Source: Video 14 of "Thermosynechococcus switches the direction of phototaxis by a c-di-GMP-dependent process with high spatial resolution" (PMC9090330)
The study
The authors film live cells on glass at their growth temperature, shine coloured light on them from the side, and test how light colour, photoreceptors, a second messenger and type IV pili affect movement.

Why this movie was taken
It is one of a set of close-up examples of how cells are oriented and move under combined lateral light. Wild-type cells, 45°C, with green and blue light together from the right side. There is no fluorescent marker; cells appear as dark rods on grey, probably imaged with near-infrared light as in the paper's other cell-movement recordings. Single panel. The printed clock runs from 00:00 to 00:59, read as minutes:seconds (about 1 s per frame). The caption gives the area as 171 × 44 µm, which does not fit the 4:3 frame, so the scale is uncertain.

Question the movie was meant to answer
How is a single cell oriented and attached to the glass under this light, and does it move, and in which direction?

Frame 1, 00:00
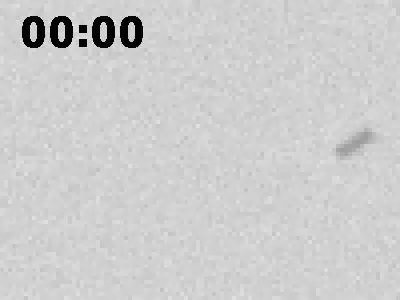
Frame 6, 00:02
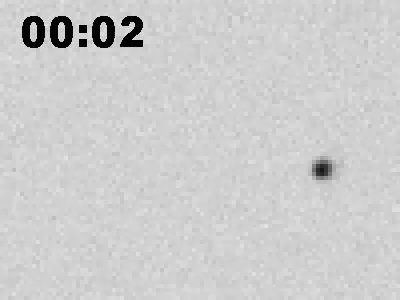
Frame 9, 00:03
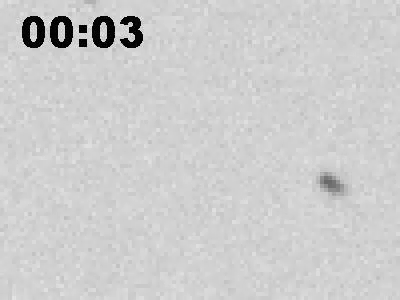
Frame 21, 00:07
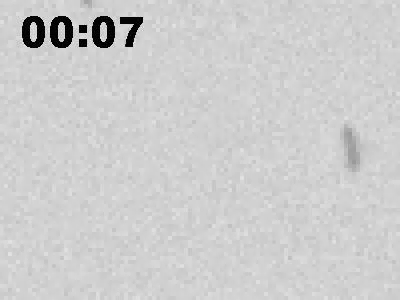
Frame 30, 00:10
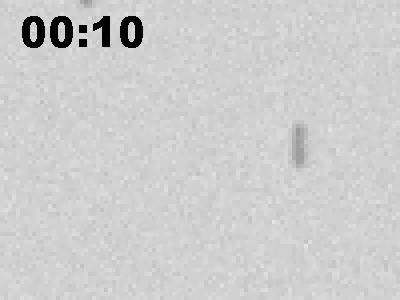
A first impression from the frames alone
Nearly all net retreat builds up on steps that end reared or partly reared; steps that end flat roughly cancel. I split the sampled steps (1-2 s apart) by the posture at their end. Steps into a short, dark profile (for example 00:02, 00:05, 00:17-00:18, 00:25-00:27, 00:37-00:38, 00:41, 00:49-00:51) add up to roughly the whole seven-length retreat. Steps ending flat (for example 00:07-00:12, 00:20-00:23, 00:28-00:35, 00:43-00:48, 00:57-00:59) sum to about zero along the beam. The positions are my own approximate readings from contact sheets. A simple ratchet could explain this: the cell rears over the pole away from the light, moving its projected centre by up to half a length, then topples in a nearly random direction. With about ten rears, biased foothold choice could supply much of the retreat and little flat crawling would be needed. The notes suggest biased pole choice but treat upright walking as a low-persistence gait; here it may be the step that carries the bias. Exceptions are clear: the cell retreats while flat at 00:07-00:10, 00:30-00:35 and 00:57-00:59, and rears lightward at 00:56.

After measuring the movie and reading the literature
Standing-up ratchet too small to explain retreat
In one filmed cell the retreat from light seems to build up only on seconds that end with it standing, but sorting the same seconds by starting posture removes the pattern, tipping over accounts for at most about a fifth of the distance, and the one other rearing cell measured does not show it.

A rod-shaped Thermosynechococcus cell, lit from the right with green and blue light, retreats leftward while repeatedly standing on one end and lying down. The first reader saw nearly all retreat fall on seconds that end with the cell standing or half standing, and proposed a ratchet: tip up over the far pole, fall at random.

What could not be tested: pulling forces are invisible here, only two rearing cells can be followed at 1 s, and no close-up dark or green-only control was available.

The sum is real in this one cell. Of -307 px, 32 reared-ending steps carry -295 and 27 flat-ending steps -12. It is fragile: the flat share moves between -12 and -78 px with the cutoff, and its interval is -154 to +130. Sorting the same 59 steps by starting posture removes it: flat-starting steps carry -170 px, reared-starting ones -137. End-posture sorting books getting up (-107 px) as 'reared' and sets lying down (+52) against flat movement (-64).

The ratchet is partly right in kind and too small in size. Rises pivot on the far pole in 8 of 9 usable steps and falls look random, 5 of 9, as proposed. But tipping geometry yields 9-17% of the retreat, and at most 18% when every rise is assigned to the far pole. The rest is translation.

Some evidence points the other way. Eleven rising steps carry 54% of this cell's retreat (p=0.006, chosen after looking), and its flat-to-flat retreat is not by itself distinguishable from zero. So in this cell rising and moving may share one cause, such as a strong pull at the far pole. That is inference; a published model says pulling at one pole tends to lift a cell.

It does not repeat. In the one other rearing cell, in Video 12, reared-ending steps take no more than their share at 5 of 5 cutoffs, rising steps carry 26% in 21% of steps, and far-pole pivots are 3 of 6. The Video 13 cell never rears and retreats in 22 of 29 steps. In Video 4, flat links retreat at least as fast as compact ones; Video 7's green/blue phase leans toward the first reader. These links are coarse.

The source paper shows this cell and likens it to Pseudomonas walking, beside a flat retreating cell, with active pili and focused light on the far side of flat cells. Rapid crawling-walking switching is published. Only a one-cell posture budget is new.

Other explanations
1. Far-pole tipping ratchet as MAIN source of retreat (about 7%). For: rises go over the far pole in 8 of 9 usable shortening steps and 5 of 5 class-changing rears (one-sided p=0.03); falls look random, 5 of 9. Both parts of the proposal therefore fit this cell. Against: the distance, at most 18%; Video 12 far-pole pivots only 3 of 6; general retreat alone also puts the centre nearer the far pole.
2. Rising steps are a power stroke, a strong far-pole pull that both lifts and translates (about 15%). For: 11 rising steps carry 54%, p=0.006. Against: post hoc, one cell; Video 12 26% for 21%; Video 4 at 1-4 min, flat>reared -0.16 ± 0.45 versus flat>flat -0.73 ± 0.05.
3. Upright walking simply faster (about 5%). p 0.09-0.34 in Video 14; Video 12 reared>reared +9.4, -4.4, -34.9, -23.0 px by threshold.
4. Imaging artefact or drift (about 3%). Fixed cell in Video 12 and debris in Video 13 do not drift. Video 14 has no reliable fixed object: one at the top edge stays near x 82-88 px from about 4 to 14 s while the cell moved back and forth; later drift is untested.

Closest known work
Nearest: PMC9090330 (source, opened) has the same cell, walking-like posture, and directed movement of upright and of flat cells; it lacks a posture budget.
PMC5515259 (passages opened): P. aeruginosa attached at one pole switch between tilted crawling and upright walking, with lower persistence when upright; no light bias.
PMC11125545 (passages opened): model in which pili pulling at one pole create a torque favouring the upright state; no phototaxis. It makes lifting-with-pulling plausible.
Gibiansky 2010 and Conrad 2011 are cited there, not opened. PMC4758948 seen as search abstract only.
Left as new: only the per-step posture budget of one cell, and the rising-step bias in that cell, unrepeated.

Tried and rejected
Threshold change (split remains but shrinks); start-posture sort (split lost); circular shift, permutation, bootstrap; tipping model on class-changing steps (about 3%, now superseded) and on all steps (9-17%); pivot counts; Video 12; Video 13; population links. My first reading that topples go back over the far pole (4 of 6) is withdrawn as a pattern: over all lengthening steps it is 5 of 9.
Population links: 4 s apart, cells about 8-9 px long, compact dark objects may be debris. Direction check works: about 0 dark, +0.60 green, -0.62 px per 4 s green/blue. Video 4, 1-4 min: start reared -0.76 ± 0.14 versus flat -0.66 ± 0.05; end reared -0.57 ± 0.17 versus flat -0.74 ± 0.05. First minute, 10 flat>reared links -1.97 ± 1.27. Video 7 green/blue: end reared -0.29 ± 0.17 versus flat -0.06 ± 0.05, and start reared -0.39 ± 0.15 versus flat -0.06 ± 0.05, both leaning toward the first reader.

